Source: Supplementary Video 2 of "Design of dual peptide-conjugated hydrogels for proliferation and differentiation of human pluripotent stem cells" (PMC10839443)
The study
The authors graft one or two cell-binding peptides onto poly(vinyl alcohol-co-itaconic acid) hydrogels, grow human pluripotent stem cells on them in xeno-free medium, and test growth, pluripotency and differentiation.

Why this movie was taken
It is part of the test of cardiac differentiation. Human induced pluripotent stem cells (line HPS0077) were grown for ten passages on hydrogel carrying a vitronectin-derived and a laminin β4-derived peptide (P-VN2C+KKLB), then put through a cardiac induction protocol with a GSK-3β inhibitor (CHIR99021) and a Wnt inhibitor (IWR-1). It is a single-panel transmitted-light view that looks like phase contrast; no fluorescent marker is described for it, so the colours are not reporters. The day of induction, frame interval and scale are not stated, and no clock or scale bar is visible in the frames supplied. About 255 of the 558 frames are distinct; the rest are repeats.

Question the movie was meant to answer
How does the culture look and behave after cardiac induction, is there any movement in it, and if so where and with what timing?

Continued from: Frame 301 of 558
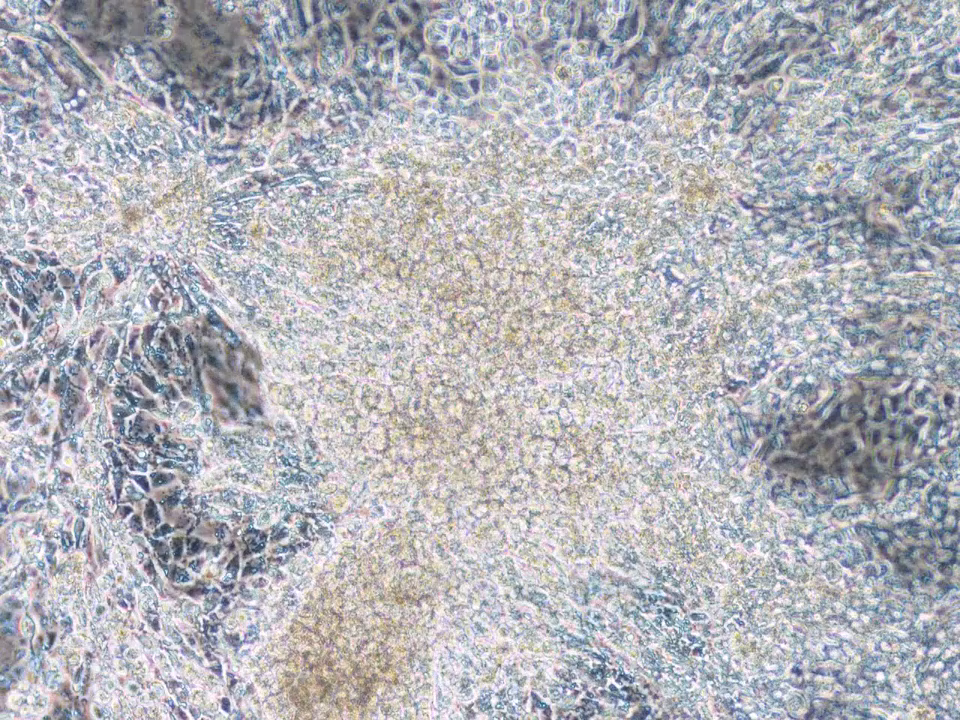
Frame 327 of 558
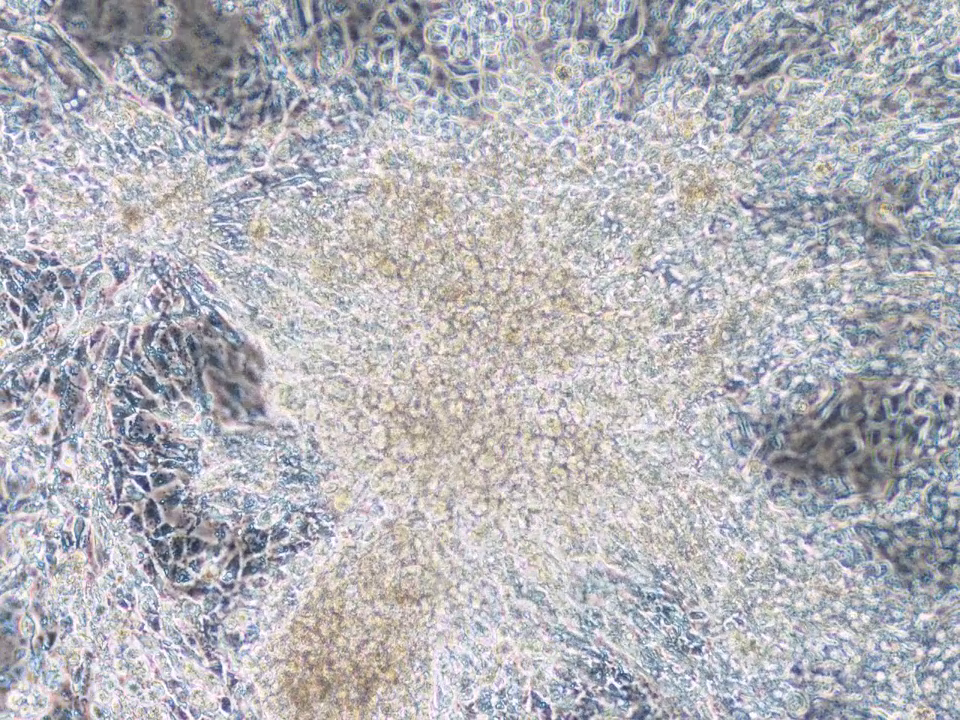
The heart-muscle tissue has fired its fifth beat, inside the predicted window, and has nearly finished relaxing. The mass is still at rest at frame 305; by frame 310 its flanks have been pulled inward with the edge of the flat-cell gap. By frame 318 the rounded cells are distinct again although the edge is still inward, so the tissue is briefly holding its shortened state. Streaks return at frame 323 as it lengthens, and by frame 327 the edge is almost home.

This split into fast pull, hold and release fits a rapid calcium rise, sustained cross-bridge force and then calcium removal, though calcium is not visible here. All four intervals fit one spacing of about 67 to 72 frames, as expected from a single dominant pacemaker group. The altered focus of the outlying cells outlasts the beat, which supports a refocus over a tissue heave. The next onset should come near frames 372 to 382.

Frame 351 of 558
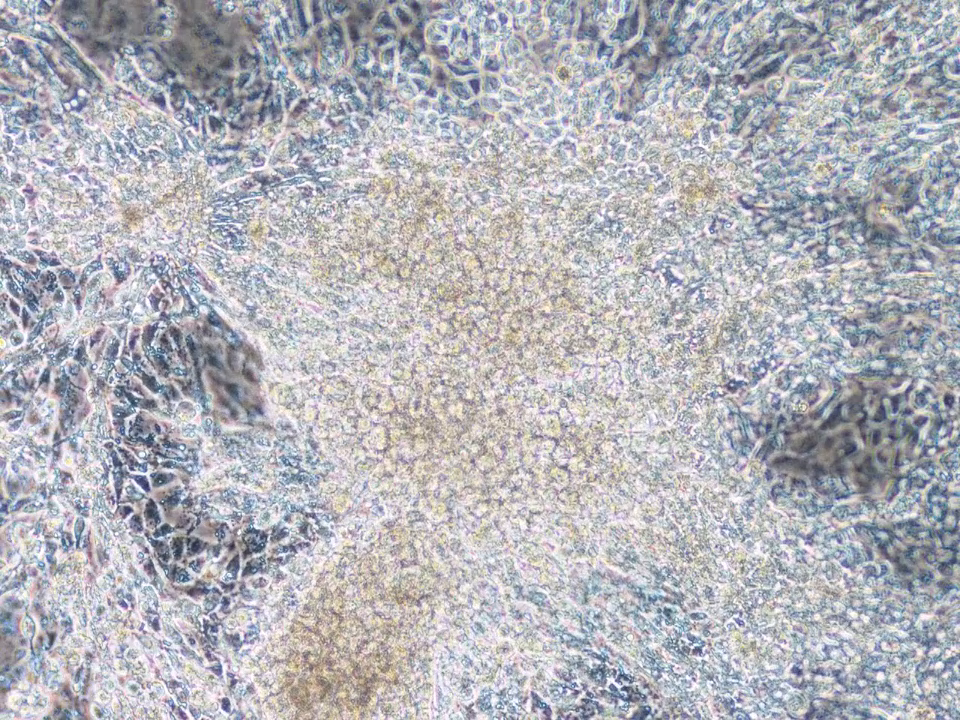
The heart-muscle tissue finishes its fifth relaxation and goes back to rest. The edge of the flat-cell gap makes at most a small final slip outward after frame 327. The rounded cells and elongated flank cells are settled by about frames 331 to 335, then keep their places through frame 351. From onset, this twitch lasted roughly 21 to 30 frames, similar to the others, so contraction and calcium removal probably still run at an unchanged pace.

The rounded cells look crisper from about frame 339 without moving, which is more likely video refresh or focus than further relaxation. The outlying polygonal cells keep their doubled outlines in the resting tissue, further supporting a refocus over a heave of the mass. No extra beat interrupts the pause, as expected if one pacemaker group still dominates; the sixth onset is not yet due.

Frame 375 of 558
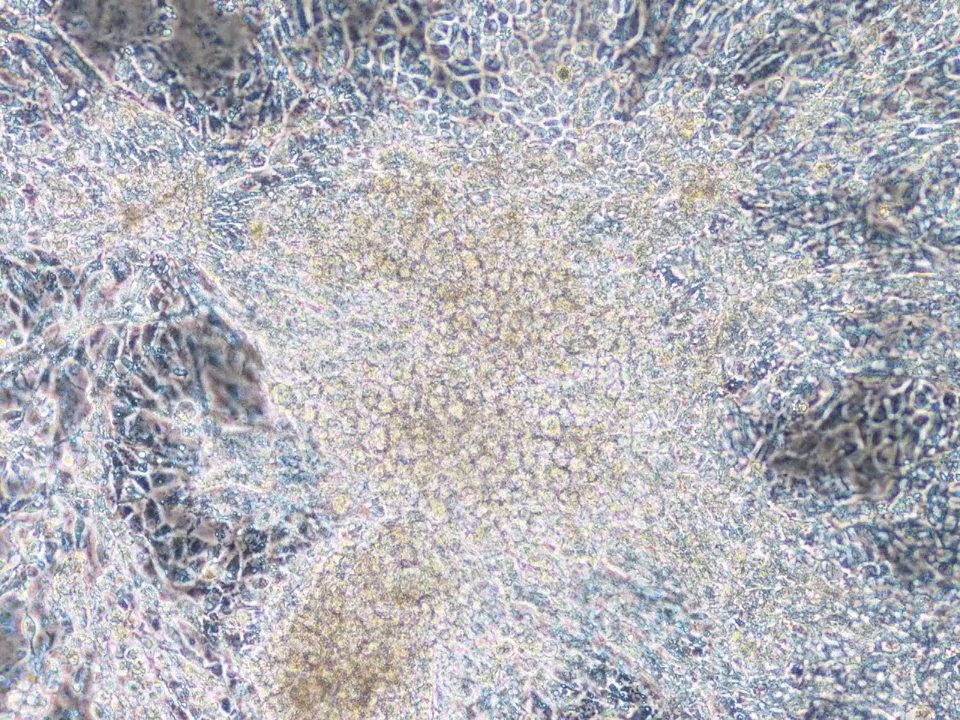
The heart-muscle tissue stays in its resting phase through frame 375, more than 40 frames after the fifth relaxation, much like the earlier pauses. The rounded cells of the mass and the edge of the flat-cell gap hold their places, with no early beat, so one pacemaker group drifting toward threshold still fits best. The flank beside the gap and the lower part of the mass look slightly softer at frame 375, but nothing there has shifted. Cells at the field edge, which have usually crept outward shortly before a beat, are also still, so the sixth contraction has not begun.

The outlying polygonal cells regain sharp, single borders gradually while the mass is at rest, from about frame 350 and nearly completely by frame 375, as the flat gap cells lose crispness. This slow reversal without any contraction is best read as another refocus across cell layers at different heights, and further weakens the idea that the tissue heaved.

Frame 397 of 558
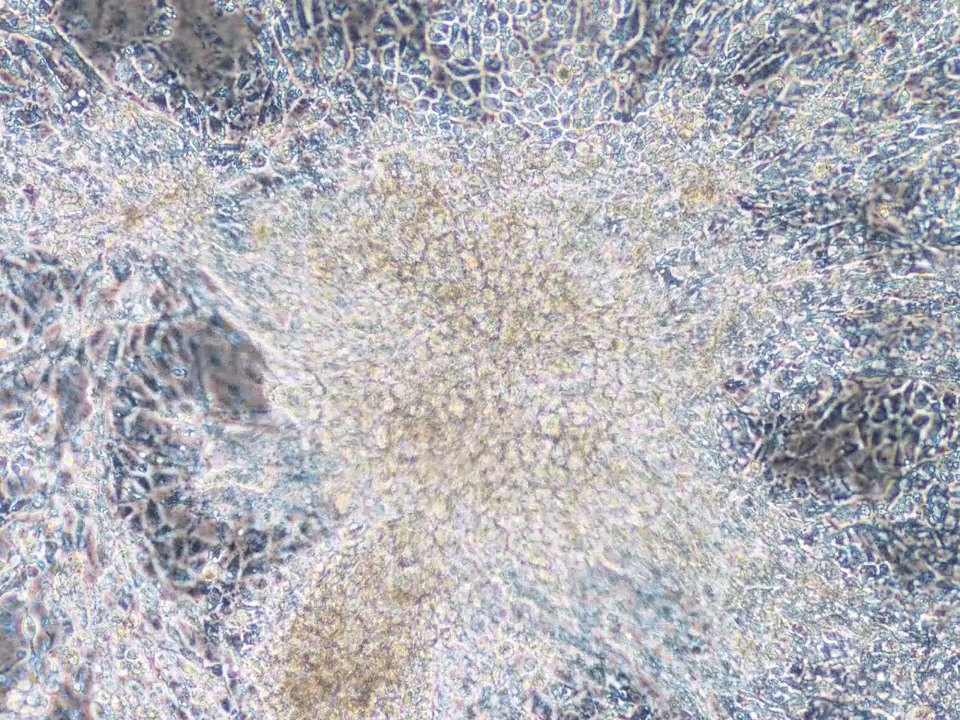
The heart-muscle tissue has fired its sixth beat, inside or just after the predicted window, and has largely relaxed again. At about frame 379 cells at the field edge beyond the elongated flank shift outward while the mass is still. The pull begins by frame 382, with the edge of the flat-cell gap drawn further inward by frame 386. The mass is fully shortened at about frames 387 to 391 and lengthens from about frame 392; at frame 397, when the flank cells streak again, only about a quarter of the shift remains.

The brief hold fits cross-bridges keeping force until SERCA and other calcium removal lower it. This onset follows the fifth by about 74 frames, slightly more than the 69 to 72 before, a difference that repeated frames could still explain. One dominant pacemaker group remains the simplest driver, probably outside the field. The compact lump again barely moves. The next onset should come near frames 448 to 458.

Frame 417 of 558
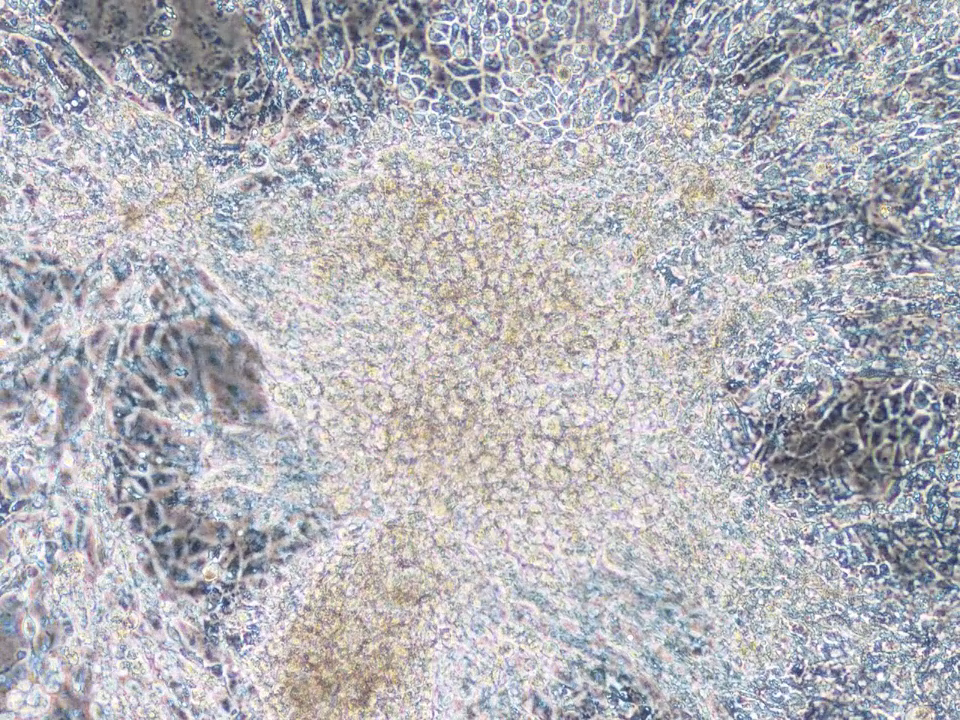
The heart-muscle tissue finishes its sixth twitch and returns to rest. The edge of the flat-cell gap makes only a small further slip outward after frame 397. Flank cells are still streaked at frame 400, sharpen through frame 404 and are distinct by about frames 407 to 410; the mass then holds still through frame 417. Some of that late sharpening may be video refresh after motion. The outlying polygonal cells meanwhile grow sharper than at the start of the movie and the flat gap cells softer, so the refocus has passed its original setting.

From onset, this twitch lasted roughly 22 to 30 frames, like the earlier ones. The fast lengthening followed by a small settling fits most cross-bridges letting go together as calcium falls, with the anchored surroundings probably recoiling last. Six similar cycles without visible lasting shortening or detachment suggest that calcium handling and attachments are keeping pace. No extra beat follows, as expected while the cells recover excitability.

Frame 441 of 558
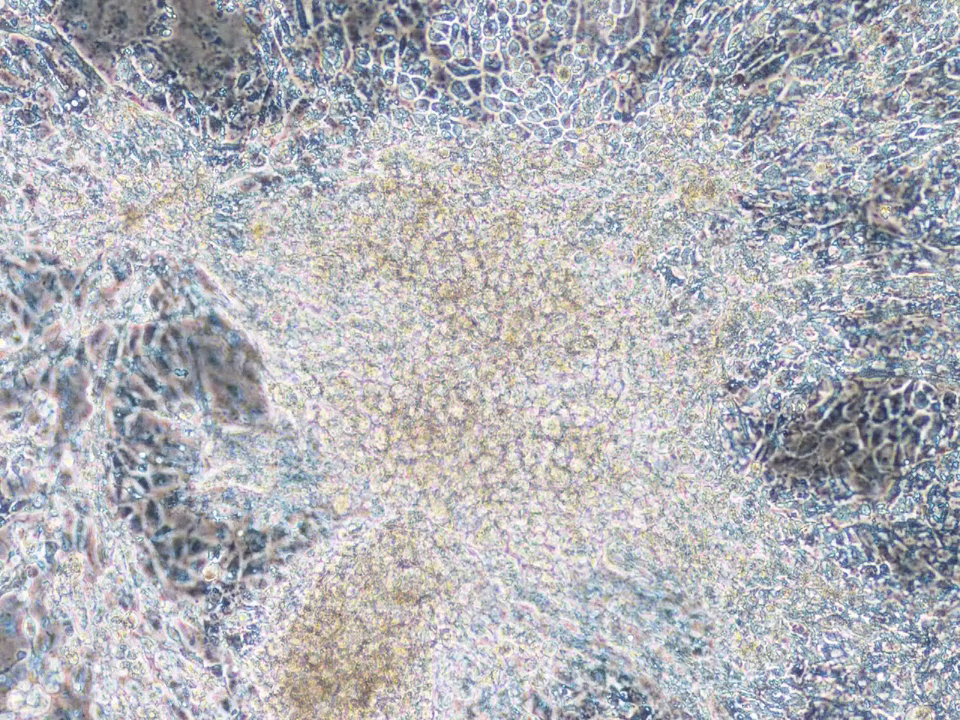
The heart-muscle tissue stays in its resting phase throughout, now more than 30 frames after the sixth relaxation. The rounded cells of the mass and the edge of the flat-cell gap hold their places through frame 441. So do the elongated cells streaming away from the opposite flank, apart from a last slight settling, and an abrupt softening of texture around frame 431 comes without any shift toward the mass. Those aligned cells therefore show no visible beat of their own between the shared twitches. In each earlier twitch they travelled furthest of all, yet their outer part was stretched by several per cent while the mass shrank. They are therefore more likely pulled along lines of tension than driving the beat, although weak cardiomyocytes overpowered by stronger neighbours would look the same.

The absence of early or local beats again fits one dominant pacemaker group, probably still drifting toward threshold while calcium stays low elsewhere. The seventh onset is not yet due, so this pause leaves the rhythm untested.

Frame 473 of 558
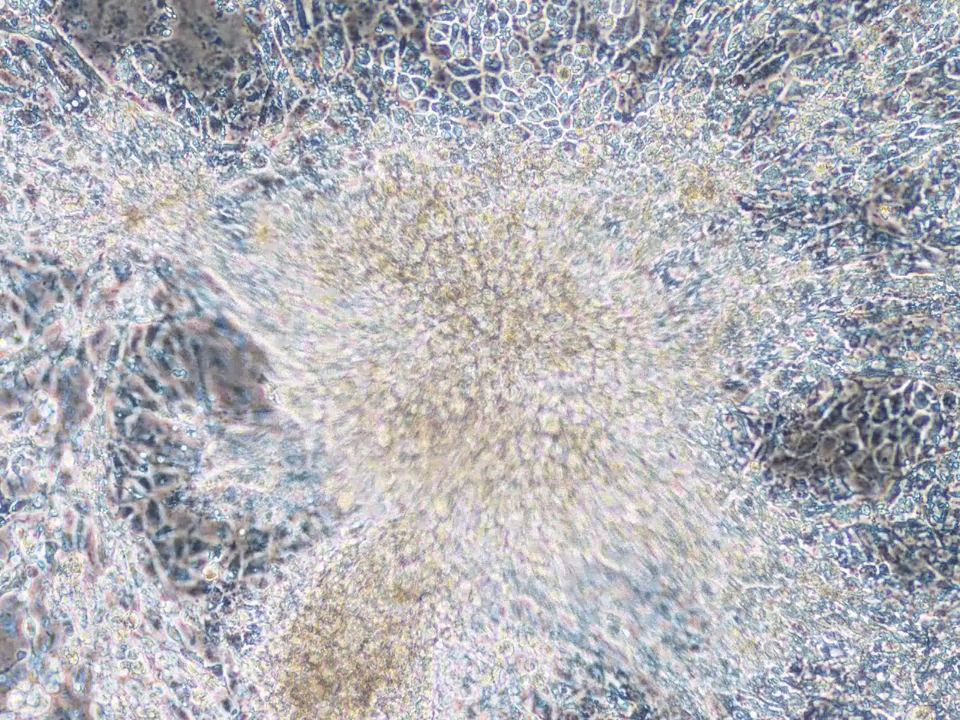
The heart-muscle tissue has fired its seventh beat, slightly later than predicted, and is about halfway through relaxing. From about frame 456 cells at the field edge beyond the elongated flank shift outward, again ahead of the mass, which is still at rest at frame 457. The pull begins at frame 460; by frame 462 the flanks are streaked and drawn inward with the edge of the flat-cell gap. Shortening is complete by about frame 468, lengthening starts near frame 470, and at frame 473 half of the shift remains. The fast pull, brief hold and release thus keep their usual order and size, so each contraction probably runs nearly unchanged.

The pause is what changed: this onset follows the sixth by about 76 to 78 frames, longer than the 69 to 72 between the first five, so a single common spacing fits less well. The pacemaker cells may be reaching threshold more slowly, through ordinary beat-to-beat variability or perhaps cooling on the stage; unevenly repeated video frames could also contribute. The compact lump again hardly moves.

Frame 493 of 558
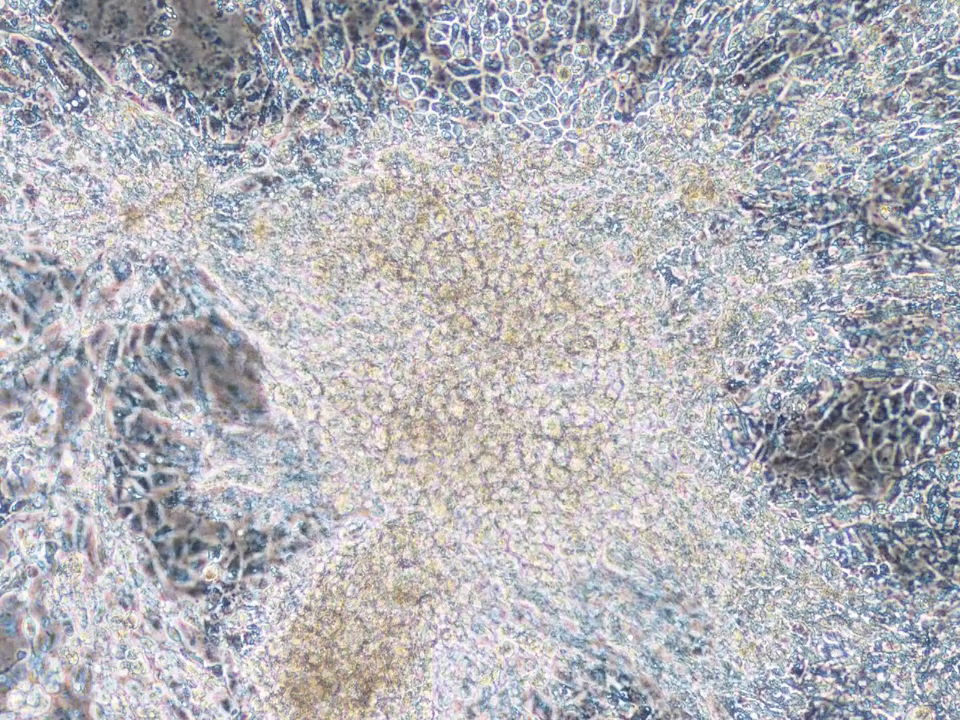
The heart-muscle tissue completes its seventh twitch and returns to rest. The second half of the release is partly hidden, because frames 474 to 476 merely repeat frame 473; the edge of the flat-cell gap then slips back outward by frame 480, where most streaking has gone, and barely moves afterward. The rounded cells and flanks are distinct by about frames 483 to 486 and hold their places through frame 493.

The shortened phase lasted about 16 frames at half height, against 11 to 13 in the earlier beats, but the repeated frames account for about three of these, so a real slowing of contraction or calcium removal is doubtful. Pacemaker timing can therefore vary without an obvious change in the twitch. This gives no firm support for cooling, which generally slows cardiomyocyte relaxation as well as pacing; ordinary beat-to-beat variability remains as likely. The tissue again recovers its shape without visible detachment or an extra beat. Given the earlier intervals, the eighth onset could fall anywhere between about frames 520 and 545.

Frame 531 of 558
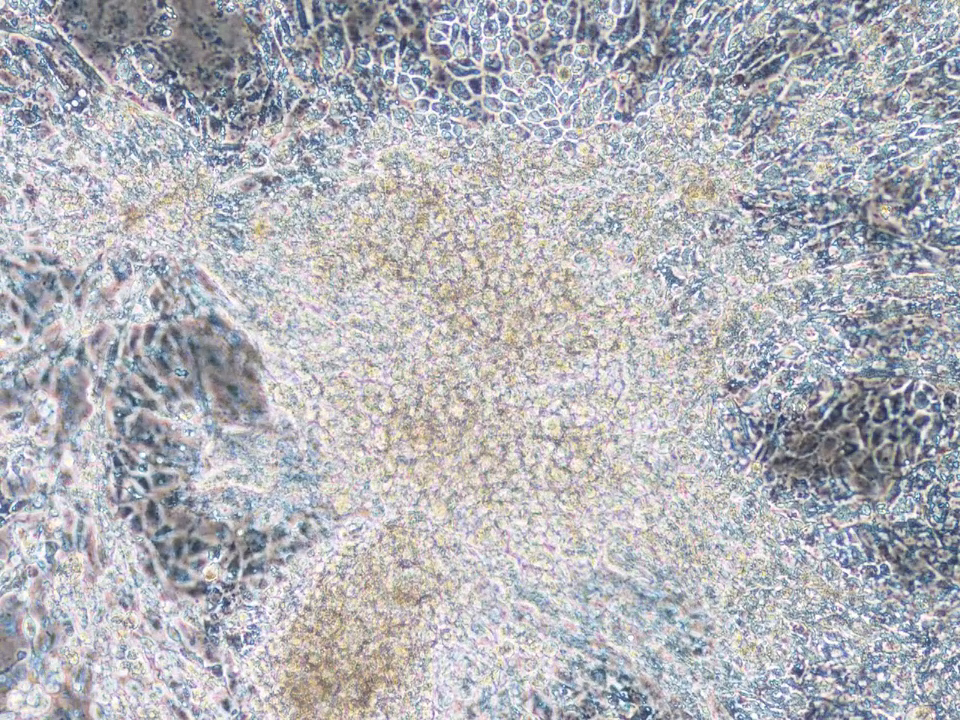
The heart-muscle tissue stays in its resting phase through frame 531, about 45 frames after the seventh relaxation. The rounded cells of the mass, the elongated flank cells and the edge of the flat-cell gap keep their places, and no extra or local beat breaks the pause, as expected if one pacemaker group still dominates.

About 71 frames have now passed since the seventh onset, as long as the early intervals, and the cells at the field edge that have tended to move first are still quiet. This interval will therefore probably be longer than the early ones, although this pause alone cannot show whether the rhythm is slowing or merely varying. The stable resting shape also shows that the longer wait did not come with residual shortening, which suggests that calcium stays low enough between beats for the sarcomeres to remain largely relaxed. The predicted window for the eighth onset remains open until about frame 545.

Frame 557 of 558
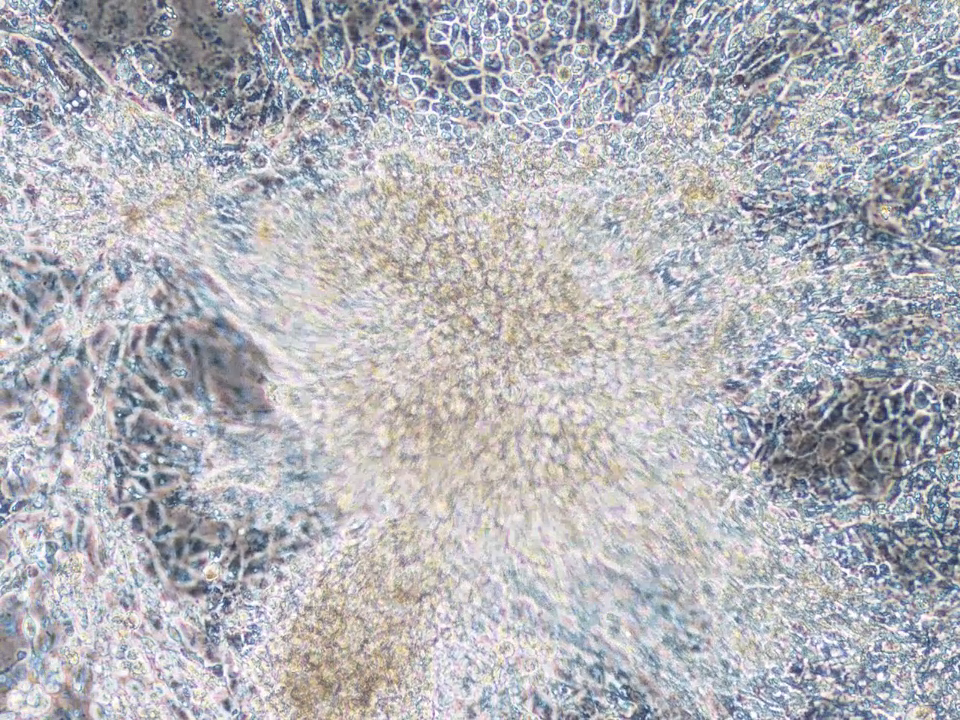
The heart-muscle tissue has fired its eighth beat, just inside the wide window I gave, and is more than halfway through relaxing as the movie ends. Cells at the field edge beyond the elongated flank creep outward from about frame 537 while the mass rests through frame 540; by frame 544 its flanks and the edge of the flat-cell gap are pulled inward. The tissue stays short until about frame 552, and at frame 557, with the flanks streaked again, about two fifths of the shift remains. Full recovery is not seen.

This onset follows the seventh by about 82 to 84 frames, so the last three intervals, near 74, 77 and 83, favour a gradual slowing over the ordinary variability I preferred. Falling pacemaker drive or cooling could cause it; uneven frame repeats remain possible. This shortened phase is no longer than in earlier beats, so pacing seems to change more than contraction. Eight beats over the same region, with the compact lump and outlying cells nearly still, best fit one coupled cardiomyocyte network. The field edge tended to move first, so the pacemaker probably lies outside the view, although neither its site nor cell identity is shown.

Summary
The dense central mass behaves as a coupled heart-muscle tissue: it shortens as a unit, holds briefly, relaxes and rests. At each peak its area falls by about 12%, while its margins are stretched. In other cardiomyocytes, pacemaker depolarisation triggers a calcium rise, sarcomeres shorten, gap junctions spread excitation, and SERCA clears the calcium. None of these steps is labelled here.

Eight beats begin near frames 28, 97, 168, 240, 309, 383, 460 and 543, within a frame or two. The intervals are about 69, 71, 72 and 69 frames, then about 74, 77 and 83, so the lengthening begins with the sixth beat. Peak shift hardly varies. The shortened phase lasts about 11 to 13 frames at half height; the seventh reads 16 but includes three repeated frames. The tissue returns to nearly the same shape after seven beats; the movie ends during the eighth relaxation. The focus change from about frame 291 reverses gradually after about 350 and overshoots by 430; it is probably refocusing.

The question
The movie answers partly. Movement is clear: after induction the culture is an uneven, multilayered tissue whose broad central mass contracts repeatedly. Frames 33–38, 100–106, 171–176, 245, 315, 389, 468 and 550 show full shortening; frames 41, 113, 180, 323, 397, 473 and 557 show release; frames 1, 137, 229, 417 and 531 show rest. The elongated flank cells travel furthest, about one rounded-cell width. The gap edge moves about a third as far and the compact lump about a sixth; outlying polygonal cells barely move. Each beat is a simple single twitch, as reported for hiPSC cardiomyocyte sheets on soft hydrogel but not on rigid dishes (PMC9299844).

Real beat rate cannot be given without a frame interval, and repeated frames limit precision. Contraction strongly suggests cardiomyocytes but does not prove identity or purity. The sister culture on P-RGDK+KKLB also beats, in a smaller patch about every 86 to 94 frames of its file; two single fields cannot show a hydrogel effect.

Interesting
First, cells at the field edge beyond the elongated flank tend to shift slightly outward a few frames before the mass pulls, most clearly in seven of the eight beats. Excitation probably arrives from contracting tissue outside the view. I am fairly sure of the order, less of the cause: a mechanical pull would look similar. Wider-field voltage or calcium imaging, and cutting the connection, would test it.

Second, the beat interval lengthens by about a fifth while the twitch changes little. Pacemaker drive may be falling; cooling is less supported, because the eighth shortened phase is no longer than earlier ones. I am moderately sure of the slowing, unsure of the cause. Timestamped recording at controlled temperature would test it.

Third, the compact lump does not shrink beside a beating mass, and the gap edge and outer elongated cells are stretched, so these neighbours are probably passive loads. The lump may be non-cardiac, uncoupled or too firmly held. Tissue and attachments recover without visible detachment, probably helped by elastic recoil. Troponin T and connexin 43 staining, electrical pacing, and traction force microscopy comparing single- and dual-peptide gels would test this.

